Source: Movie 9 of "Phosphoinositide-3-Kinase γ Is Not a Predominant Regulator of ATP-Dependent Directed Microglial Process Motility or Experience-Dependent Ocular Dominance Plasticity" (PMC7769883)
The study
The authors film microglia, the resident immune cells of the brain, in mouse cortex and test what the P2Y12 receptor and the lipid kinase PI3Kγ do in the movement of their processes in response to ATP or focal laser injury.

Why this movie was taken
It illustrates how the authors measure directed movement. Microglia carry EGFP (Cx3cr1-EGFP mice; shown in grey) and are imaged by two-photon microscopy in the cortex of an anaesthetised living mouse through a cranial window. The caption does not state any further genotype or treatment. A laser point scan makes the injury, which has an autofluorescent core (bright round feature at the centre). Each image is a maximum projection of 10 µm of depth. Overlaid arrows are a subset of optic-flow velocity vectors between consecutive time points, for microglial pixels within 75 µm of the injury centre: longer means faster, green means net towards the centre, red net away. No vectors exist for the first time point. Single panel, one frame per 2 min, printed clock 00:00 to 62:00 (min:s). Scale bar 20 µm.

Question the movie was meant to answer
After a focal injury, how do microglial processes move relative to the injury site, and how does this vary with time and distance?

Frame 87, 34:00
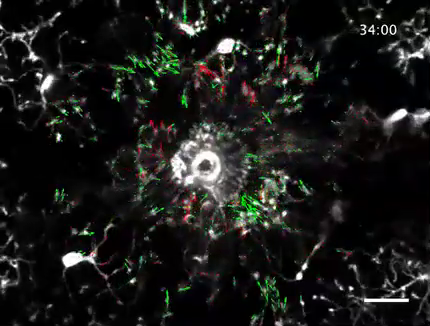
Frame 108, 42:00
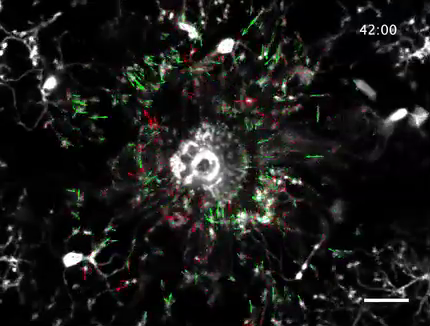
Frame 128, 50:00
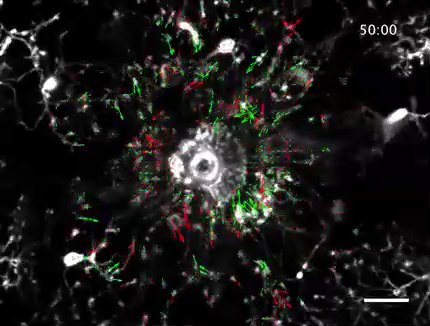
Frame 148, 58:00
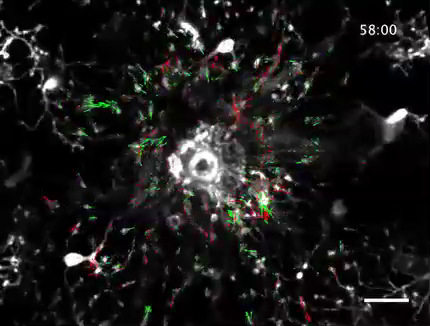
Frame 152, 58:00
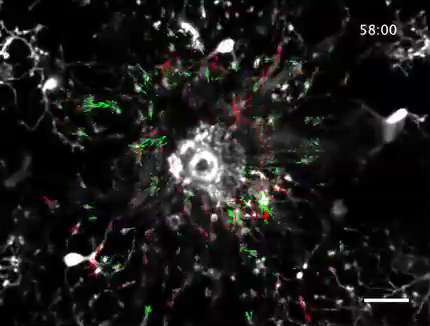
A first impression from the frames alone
A crescent of EGFP-positive material seems to precede a persistent ring at nearly the same place. Seen: at 30:00-32:00 a small crescent lies a few µm from where an EGFP-positive ring, about 5 µm wide with a dark centre, is outlined from about 42:00. The ring then holds its position to 62:00. The bright swollen process tip seen at 20:00-24:00 ended within roughly 10 µm of this place. Established: phagocytic cups can start as crescents and close around a target. Inference: a swollen tip, then a cup, then a closed wrap could be one engulfment by a process ending at a distance from the lesion border. The frames do not show continuity between these shapes or any cargo.

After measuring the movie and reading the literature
Microglial structures form one ring near a wound
In one filmed event about 28 µm from a tiny laser wound in mouse cortex, two bright microglial structures came together and formed a small hollow ring that stayed put for about 20 minutes; it may be the wrapping of a small object, but no object was labelled and uptake was not tested.

Whether the ring is engulfment cannot be decided from this file: the z-stack, a cargo label and a lysosomal reporter are all missing. What can be decided is what the pixels show, in one event.

About 28 µm from the wound an EGFP-positive ring appears as an open cup at 38-40 min, looks closed from 42 min and stays within about 1 µm of one place to 62 min. Its mid-wall diameter is about 4 µm. From 46 min 81-100% of its wall is clearly brighter than its centre, against 31-38% at 30-34 min. The same recording appears without arrows in Movie 8, where the sequence is visible by eye, although compression blurs it enough to fail the automatic test.

The history differs from the first reader's. The crescent at 30-32 min closes into a smaller ring about 7 µm away at 34-36 min, and is gone from there by 46 min. Meanwhile a band, plausibly the earlier swollen tip, creeps in from the left, from x164 at 20 min to x173 at 40. Left and right peaks meet at 42-44 min, where the lasting ring is. So the ring forms where two structures meet.

How special is it? Scoring every position in the same way, the ring has 13 ring-like time points after 32 min and one before. But six other sites in the same half also last 8 or more time points, two of them longer; four lie in the dense border 12-17 µm from the wound, and those viewed look like gaps between bright blobs. One of three uninjured panels has such a site too. None of two other in vivo injuries repeats the sequence; the P2Y12 KO has only a compact body that becomes weakly hollow.

I therefore give a wrap around a small unlabelled target and a loop made by overlapping processes in a 10 µm projection equal odds, about 0.4 each.

The passages read of the paper do not mention it; Figure 6 shows this injury only to 30 min, and Figures 1 and 5 show slices. The Extended Data image from this recording was not available. Process wrapping of swollen cortical axons within minutes is known (PMC4916329), as are cups on microglial processes (PMC7250868). What remains is one unlabelled example beside a laser wound. The raw z-stack would show whether the wall closes in depth and whose processes form it.

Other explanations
1) Projection loop: processes at different depths overlap around an empty gap (about 0.4, equal to the leading reading). For: 10 µm projection; ring-like sites elsewhere, including uninjured tissue. Against: near-circular wall, isolated, formed by convergence of two structures.
2) Processes settling round a pre-existing structure such as a vessel or cell body in section (about 0.12). For: the ring borders a dark area. Against: 2 µm lumen is small for a capillary or soma; no outline before.
3) Vacuole inside a swollen process tip (about 0.07). For: the P2Y12 KO body goes from compact to weakly hollow. Against: the control ring begins as an open cup.
4) Arrows, drift, focus change or compression (about 0.01). For: acquisition gap at 32 min; the ring test fails in the compressed copy. Against: the arrow-free copy shows the ring by eye; no jump in frame correlation.

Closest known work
Nearest: PMC4916329 (Kato 2016, opened in passages): microglial processes repeatedly wrap swollen axons in cortical slice within minutes, sometimes removing debris, without soma migration. Same: process wrapping on this time scale. Differs: hyperactive, dye-filled axon in slice, no laser wound.
PMC7250868 (opened in passages): process-borne phagocytic cups filmed in CX3CR1-GFP slices, one forming and retracting in about 4 min. Same: cup shape and marker. Differs: spinal cord, days after axotomy, short-lived.
PMC4424843 (opened for keywords): laser injury and bulbous endings; returned passages report no ring.
PMC7982483 (review, passages): live imaging of microglial phagocytosis.
PMC4553390, PMC9674339 (abstracts only): zebrafish microglia engulf dying neurons.
Left as new: only a single unlabelled example in vivo beside a laser wound, holding for about 20 min.

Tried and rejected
Ring detectors: a check timed out; a check was too loose (16-103 hits per panel, including baseline); a check had a sign error and its scores are discarded; a check ranks R2 second in late Movie 9 (0.30) but gives 0.06 for it in the arrow-free copy, and 0.35 to a chance loop in the P2Y12 KO; a check timed out; a check is the one used. In a check sites lasting 8 or more time points were: Movie 9 early 1, late 7; Movie 8 control 0 and 1 (not R2); P2Y12 KO 1 and 1; PI3Kγ KO 0 and 0; uninjured 0, 0, 1. The rise from 1 to 7 in Movie 9 does not reproduce in the other injury panels, so no rate claim is made; files differ in compression, and baseline lasts only 16 time points. The soma drift check was contaminated by bright processes and is not used. The radial fit to the P2Y12 KO body found no hollow centre before 50 min.

